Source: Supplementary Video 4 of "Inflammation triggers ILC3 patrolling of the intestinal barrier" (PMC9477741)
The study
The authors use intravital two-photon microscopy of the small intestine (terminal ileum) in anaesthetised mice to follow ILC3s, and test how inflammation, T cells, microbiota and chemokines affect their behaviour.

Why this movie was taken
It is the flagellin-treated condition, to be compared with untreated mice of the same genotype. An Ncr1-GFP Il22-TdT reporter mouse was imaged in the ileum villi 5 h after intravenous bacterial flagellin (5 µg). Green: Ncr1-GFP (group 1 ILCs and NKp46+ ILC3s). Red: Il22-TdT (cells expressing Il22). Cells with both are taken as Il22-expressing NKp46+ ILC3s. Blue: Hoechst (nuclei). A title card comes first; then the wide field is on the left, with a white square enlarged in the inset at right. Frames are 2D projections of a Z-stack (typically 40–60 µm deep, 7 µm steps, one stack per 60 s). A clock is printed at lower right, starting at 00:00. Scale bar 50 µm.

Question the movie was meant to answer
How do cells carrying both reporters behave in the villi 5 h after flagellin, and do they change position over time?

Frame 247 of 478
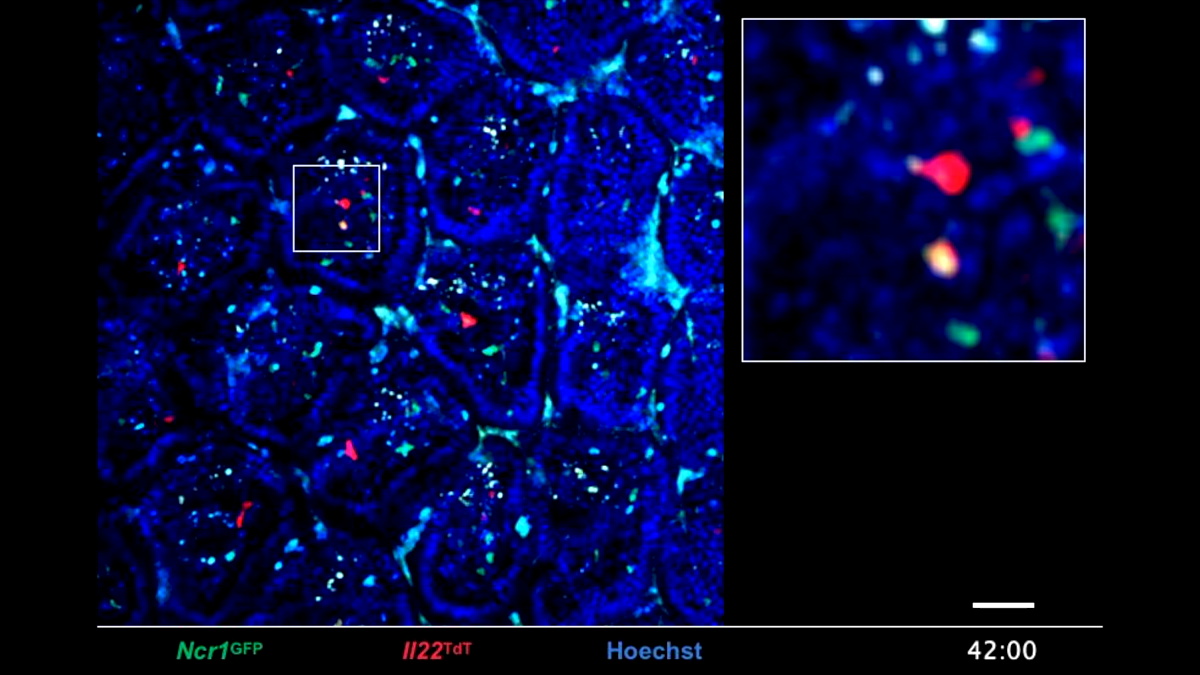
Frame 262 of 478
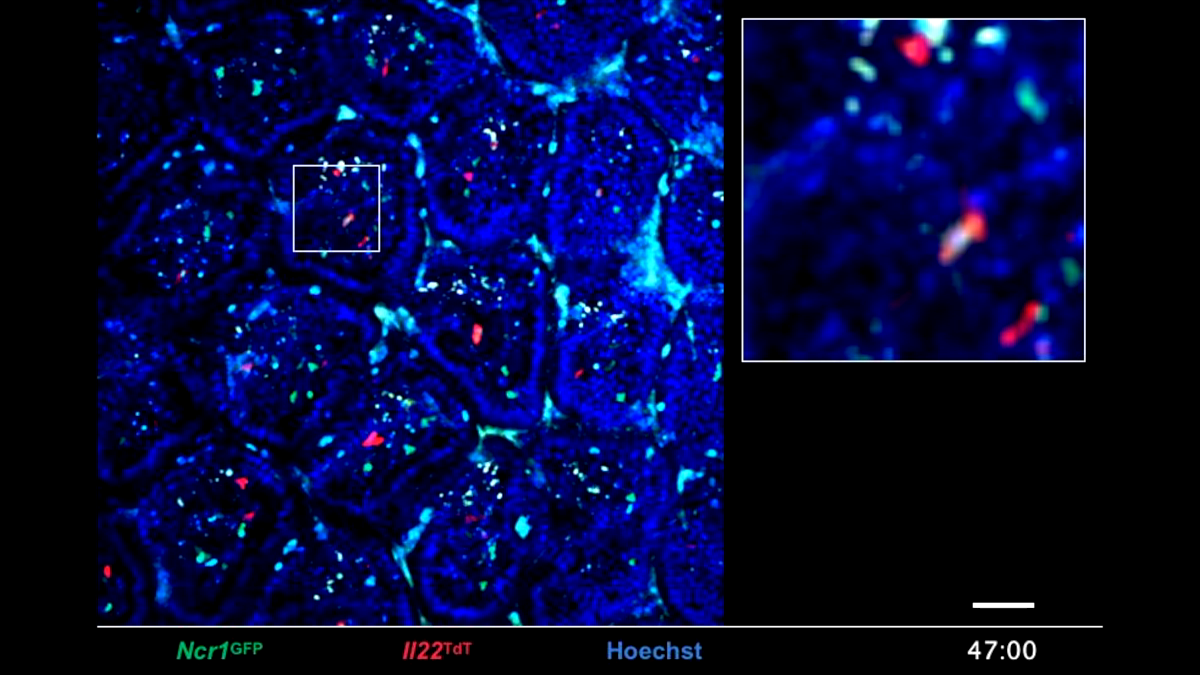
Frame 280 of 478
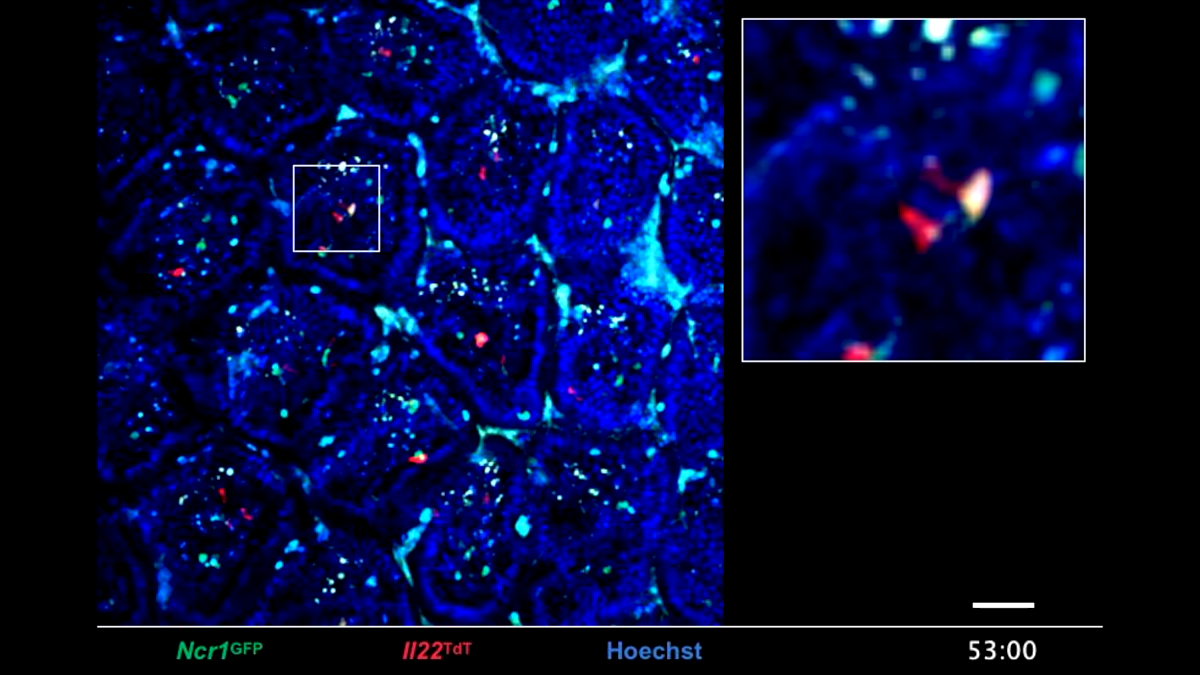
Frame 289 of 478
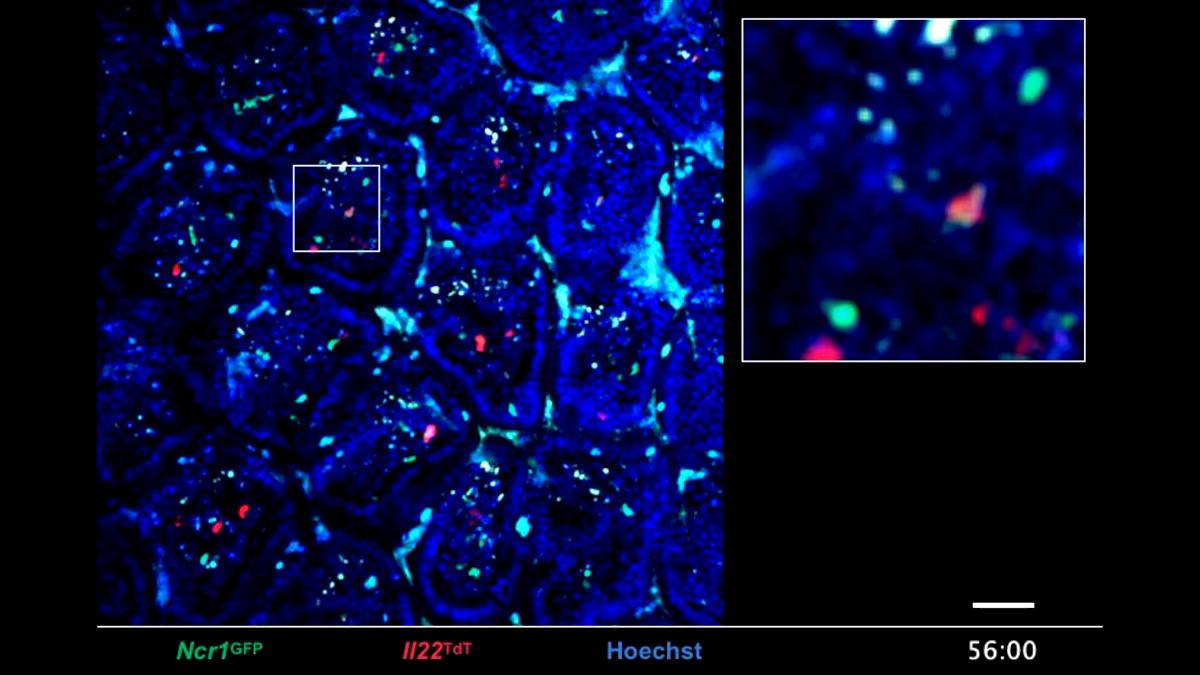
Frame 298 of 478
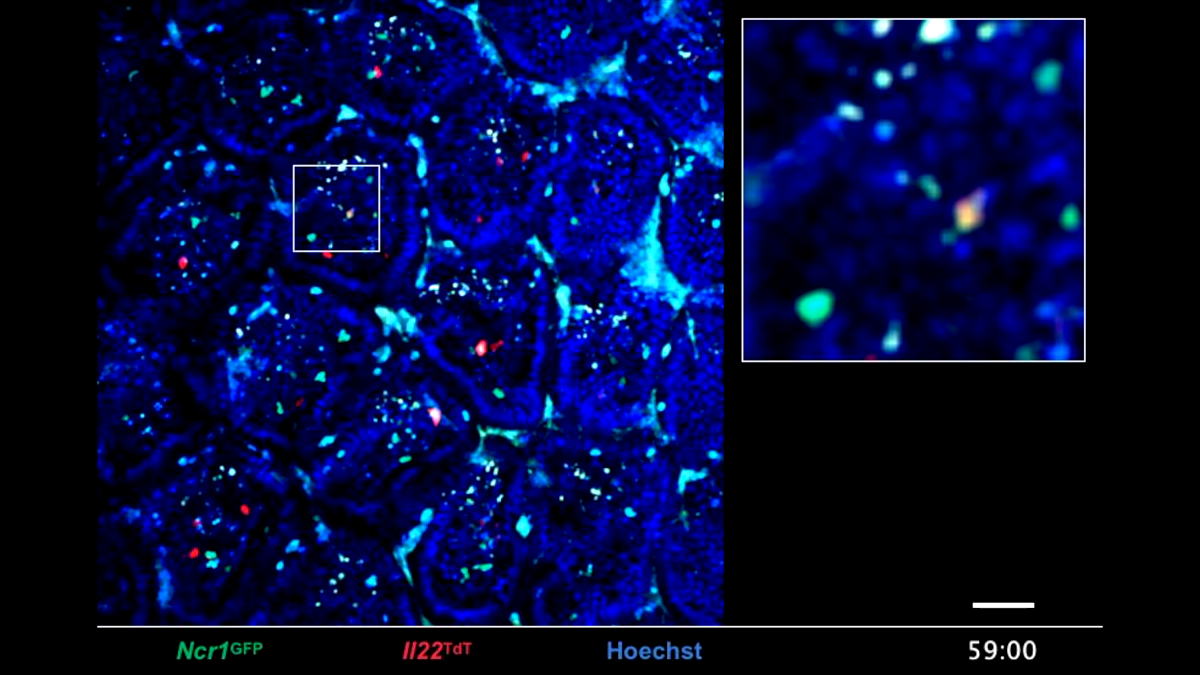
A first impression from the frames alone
A formerly rounded cell makes a long run toward the villus edge and then shows strong GFP. After sitting rounded for most of the hour, this TdT body moves nearly 30 µm by minute 42, reverses, and appears to run toward the villus edge until minute 59. From the sheets I estimate roughly 70-80 µm net between minutes 42 and 59, well beyond the territory of the inset cell. GFP becomes strong along it as it nears the edge. If this is one cell, it is a longer-range, more persistent mode than the confined patrol in the inset, and it may be directed by an epithelial or luminal cue. Continuity between minutes is likely rather than certain.

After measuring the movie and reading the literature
Parked Il22-reporter cell suddenly travels across its villus
In an inflamed mouse gut, one Il22-reporter cell stayed almost still for 37 minutes, then changed shape and crawled about 75 micrometres across its villus, turning brighter in green and blue over the last five minutes; one cell cannot show why it left, what type it was, or whether it was heading for the edge.

What cannot be tested comes first: with projected, display-scaled frames and one cell, neither cause, lineage nor depth can be settled, and homing toward the edge is not shown.

What is seen is clear. In the lower central villus one Il22-TdT body is present at all 60 minutes, with no competing TdT body beside it. For 37 minutes it is round and arrested, net 4.5 µm. At minute 38-39 it elongates and leaves, moves 32 µm almost straight, pauses, turns at 46-47, and ends 75 µm from its turning point. Drift is about two pixels.

The count is one cell: 1 of 5 eligible tracks here, 0 of 3 in the untreated movie, and 2 of 13 in Supplementary Video 7, neither of those secure. This supports no statement about flagellin.

The green signal needed a correction. At rest the cell's pink is near the TdT legend colour. Green rises when small green bodies touch it at 48 and 53-54 and falls back at 51-52. I first put the final whitening down to a fixed strip under the cell. Measurement went against that: the same pixels without the cell have green of 10-15, against 134-160 with it, the strip does not brighten, and green fills the cell outline at 56-59. The reader's late gain is therefore real in the pixels. Whether it is GFP is open, because blue rises too and red is near the top of its display range. A steady, low GFP that becomes visible at a shallower position is as good a reading as any. The cell may be a double-positive ILC3 or a GFP-negative cell.

Direction: none of 7 steps at minutes 38-44 points to the final position, and 11 of 14 do later, but that end point was picked afterwards. The path may follow the inside of the epithelium, unmeasured.

The range is not a new mode. The paper classes flagellin tracks as spot, wavy, loop or mixed, with samples spanning 70-90 µm and overlays reaching further. It reports GFP-negative TdT+ cells as faster at steady state. What its averages leave out is the timing within a track; a reviewer asked about the immobile-to-mobile switch. Colonic ILCs leaving cryptopatches and activated gut ILC2s moving more are relatives, not the same event.

I rate it a clean single example of known patrol behaviour with an unexplained late brightening. Raw 3D stacks with unmixed channels, scoring waiting time and launch per cell, would decide.

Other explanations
1. Several cells stitched together: about 3%. For: the 14.6 µm step. Against: checks.
2. Tissue drift: about 1%. Against: drift at most about 2 px.
3. Late green only from static overlapping material: about 10%, lowered after testing. For: the cell ends on a strip. Against: checks. Moving green bodies do explain part of min 48 and 53-54.
4. Depth or brightness change, with steady low GFP: about 45% for the late rise. For: green and blue rise together. Against: red hardly changes, though its display is near the top of its range. Needs the raw stack.
5. Directed by an epithelial or luminal cue: about 10%. Direction to the final point: 0 of 7 steps at min 38-44 point toward it (cosine >0.5; distance stays about 75 µm), then 11 of 14 at min 45-58. The end point was chosen after the fact, so the second count is circular; n=1 and the movie ends on arrival.
6. Contact guidance along the inside of the epithelium: about 30% as a contributor. For: the mean projection suggests the path follows the margin at min 50-57. Not measured.
7. Launch triggered by contact with a green cell: about 10%. For: a GFP+ cell hovers nearby during much of min 0-22. Against: none is adjacent at launch.

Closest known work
Nearest: PMC9477741 (opened; source): same condition, patrol classes, range and speed. Left as new: the within-track timing (37 min arrest, then an abrupt launch) and the late green-blue rise, in one cell. PMC4733039 (opened at passages): colonic IL-23R-GFP ILCs are static in cryptopatches, while motile ones outside average about 9 µm/min and exit more after anti-CD40; different site, no villus run. PMC8415880 (opened at passages): gut IL-13+ ILC2s show enhanced motility after helminth infection (3.8 µm/min); different subset and trigger. PMC10110959 (abstract only): migration modes and transitions in cultured dendritic cells.

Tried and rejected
Rejected after testing: my own first reading that the final whitening is overlap with the static strip. Also lowered: that the cell is probably GFP-negative. Splices, clock and drift do not explain the run. Flagellin specificity: 1 of 5 against 0 of 3, not supported. Second launch in the lower-left villus (tracks at 238,505 and 248,497): several TdT cells cross, identity insecure. Field-wide speeding up after about min 38: median rises, but few tracks contribute and this cell is among them. Homing of other TdT cells to the same edge: not tested, too few tracks. Not possible here: 3D tracking, raw channels, unmixing, perturbation. Literature searches gave no closer match.

